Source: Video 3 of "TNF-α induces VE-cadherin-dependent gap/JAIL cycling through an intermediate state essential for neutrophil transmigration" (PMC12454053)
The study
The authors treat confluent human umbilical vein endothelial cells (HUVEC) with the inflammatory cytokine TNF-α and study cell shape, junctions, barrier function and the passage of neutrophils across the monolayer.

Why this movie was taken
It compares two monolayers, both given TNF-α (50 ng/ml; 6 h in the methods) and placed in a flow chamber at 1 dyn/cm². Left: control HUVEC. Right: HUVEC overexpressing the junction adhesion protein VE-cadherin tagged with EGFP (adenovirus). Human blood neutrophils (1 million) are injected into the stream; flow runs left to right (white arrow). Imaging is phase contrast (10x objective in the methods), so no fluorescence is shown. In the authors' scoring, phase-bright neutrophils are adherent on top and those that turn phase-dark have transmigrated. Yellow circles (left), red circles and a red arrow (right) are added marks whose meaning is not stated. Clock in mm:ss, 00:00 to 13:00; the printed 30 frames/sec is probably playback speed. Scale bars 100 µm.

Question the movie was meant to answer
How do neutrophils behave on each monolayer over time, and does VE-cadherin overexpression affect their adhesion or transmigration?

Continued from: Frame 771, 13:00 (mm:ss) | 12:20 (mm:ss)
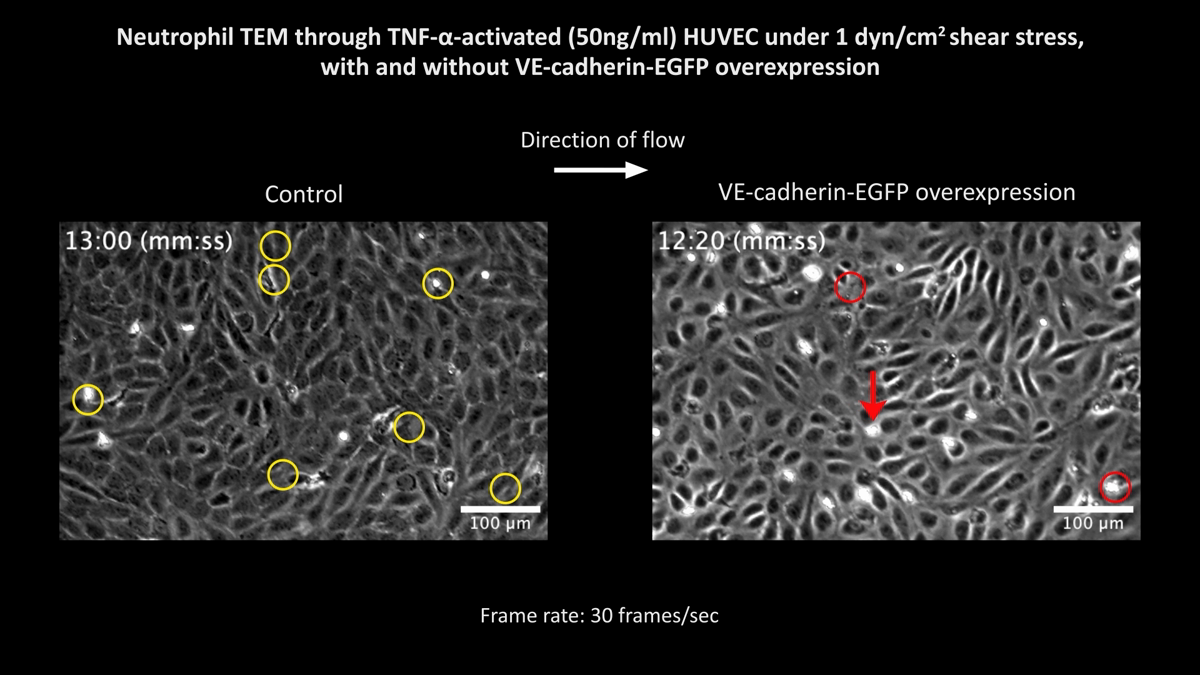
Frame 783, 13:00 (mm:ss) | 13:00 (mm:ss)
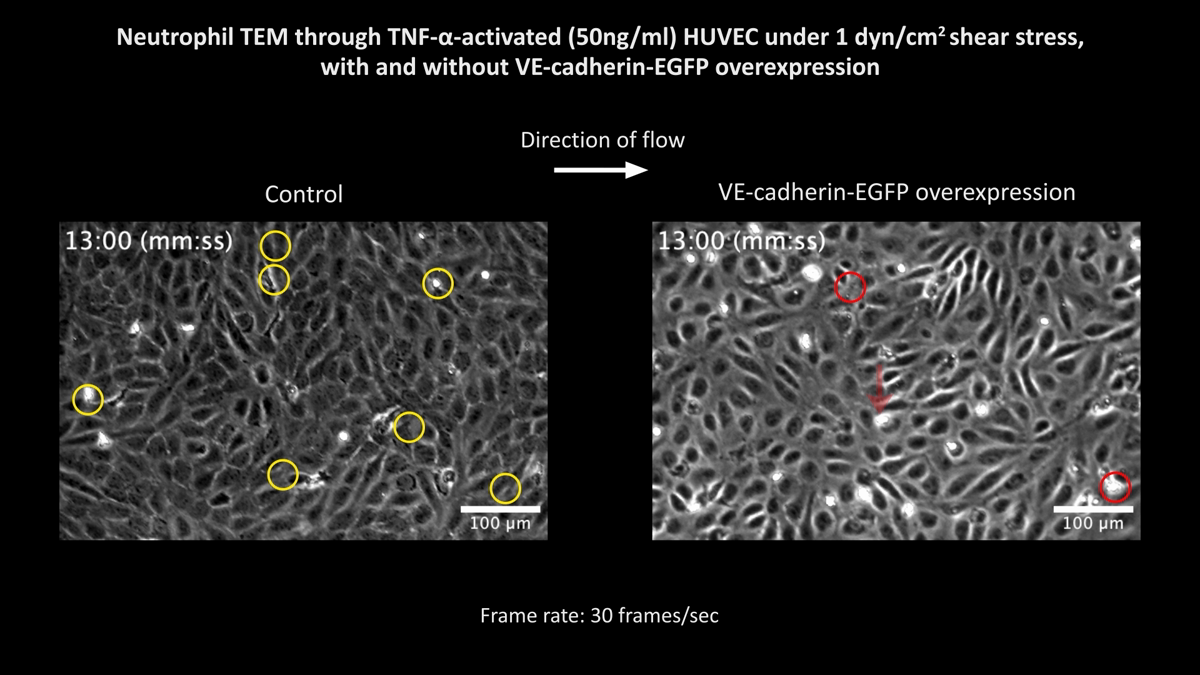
The VE-cadherin-overexpressing endothelium ends its record with neutrophils still crawling on its surface and no new clear crossing. By 13:00 the arrowed neutrophil has moved about 18 µm in 40 s, downstream and across the flow, and is still phase-bright after nearly ten minutes of contact. A neighbour advances about 15 µm downstream and another cell moves a similar distance across the flow, so adhesion and motility persist. The neutrophil that crossed still crawls under the sheet, about 100 µm from its entry point. At the second circle the neutrophil and the older body stay bright, but a faint irregular outline appears beside them in the last 20 s. This may be the first part of a second crossing, and the record ends before it can be confirmed.

About fourteen captured neutrophils can be followed phase-bright to the end, most from the first minutes after arrival. Over matched 13-minute records, early capture was similar, but only one clear crossing occurred here against about six in the control. Extra VE-cadherin therefore probably limits the exit step, perhaps because reinforced catenin-linked junctions resist opening. In mice, fusing VE-cadherin to α-catenin likewise blocks extravasation at several sites (PMC11196655). Here it remains inference: this is one field each, and viral effects are not controlled within the movie.

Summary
TNF-α-activated endothelium slows passing neutrophils, holds them and lets some through. Elsewhere, selectins, then integrins binding ICAM-1, do the holding, and VE-cadherin junctions yield locally for passage. Here, both sheets stay closed under flow, and neutrophils reach both at about 03:00 on each layer's own clock. By 04:30 each holds about twelve bright cells, some of which roll, arrest or crawl upstream against the flow.

In the control, neutrophils broaden and then darken in place: one from 04:10 to 05:40, four from about 07:00 to 08:40, and one from 09:30 to 10:10. A seventh begins to flatten after 12:10 but is unfinished at 13:00. Irregular outlines later move, which suggests crawling beneath the sheet. Adhesion is reversible: some bright cells slide 60-70 µm in 10 s, and one is lost without a trace. Delivery, rolling and capture continue to 13:00.

In the VE-cadherin layer, one circled neutrophil crosses at 04:50-05:20 and then crawls beneath the sheet, partly upstream, ending about 100 µm away. About fourteen others, including the arrowed one, can be followed phase-bright to 13:00. At the second red circle a neutrophil crawls up to a bright body present since 00:00, and a faint outline beside them after 12:50 may be a second crossing starting.

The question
The movie answers partly. Early adhesion is similar: about twelve bright cells on each layer by 04:30, and crawling persists in both. Transmigration appears lower with extra VE-cadherin: one probable crossing against about six in the control (04:10-10:10). Capture works and cells stay motile, so this supports restricted exit more than failed adhesion, but not a complete block. Bright-cell counts alone would mislead, because control cells also slide away or leave the view. It shows one field each, with marked cells chosen by the authors, some fates ambiguous and stronger halos in the VE-cadherin layer. No fluorescence shows junctions opening here, and viral effects are uncontrolled. Companion movies suggest how it works: overexpressing cells elongate less after TNF-α (Video 1), and a neutrophil in an overexpressing layer lies in a gap in the VE-cadherin signal that was open before it arrived (Video 4). In mice, fusing VE-cadherin to α-catenin obstructs junctions and blocks extravasation in lung, skin and cremaster, though not into the peritoneum (PMC11196655).

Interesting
1. The control may have preferred exits. Two crossings lie about 40 µm apart, and at 12:10-12:50 a later neutrophil stops where one probably crossed. Exit hotspots are known on inflamed endothelium, and ICAM-2 helps neutrophils crawl upstream to find them (PMC10503216). Low confidence here; map many crossings against live VE-cadherin and ICAM-1 and ICAM-2 and compare with random placement.

2. Finding an exit seems slower than passing it. Control neutrophils usually wait minutes but darken in roughly 20-90 s, and the one VE-cadherin crossing is similarly quick. Extra VE-cadherin may lower the chance of starting a crossing more than its speed, as if only rare, already weak sites can be used. Moderate confidence for the control, low for the comparison; measure waiting and crossing times separately across graded expression.

3. Neutrophils denied exit search very unequally. On the VE-cadherin layer one moves about 145 µm downstream, the arrowed one about 120 µm net, partly by a slip, and another only about 13 µm in nine minutes, all staying bright. Either the cells differ, or some sit where nothing can be opened. Low confidence, from one field; track all neutrophils on both layers, with Mac-1 or LFA-1 blockade to separate crawling from slipping.

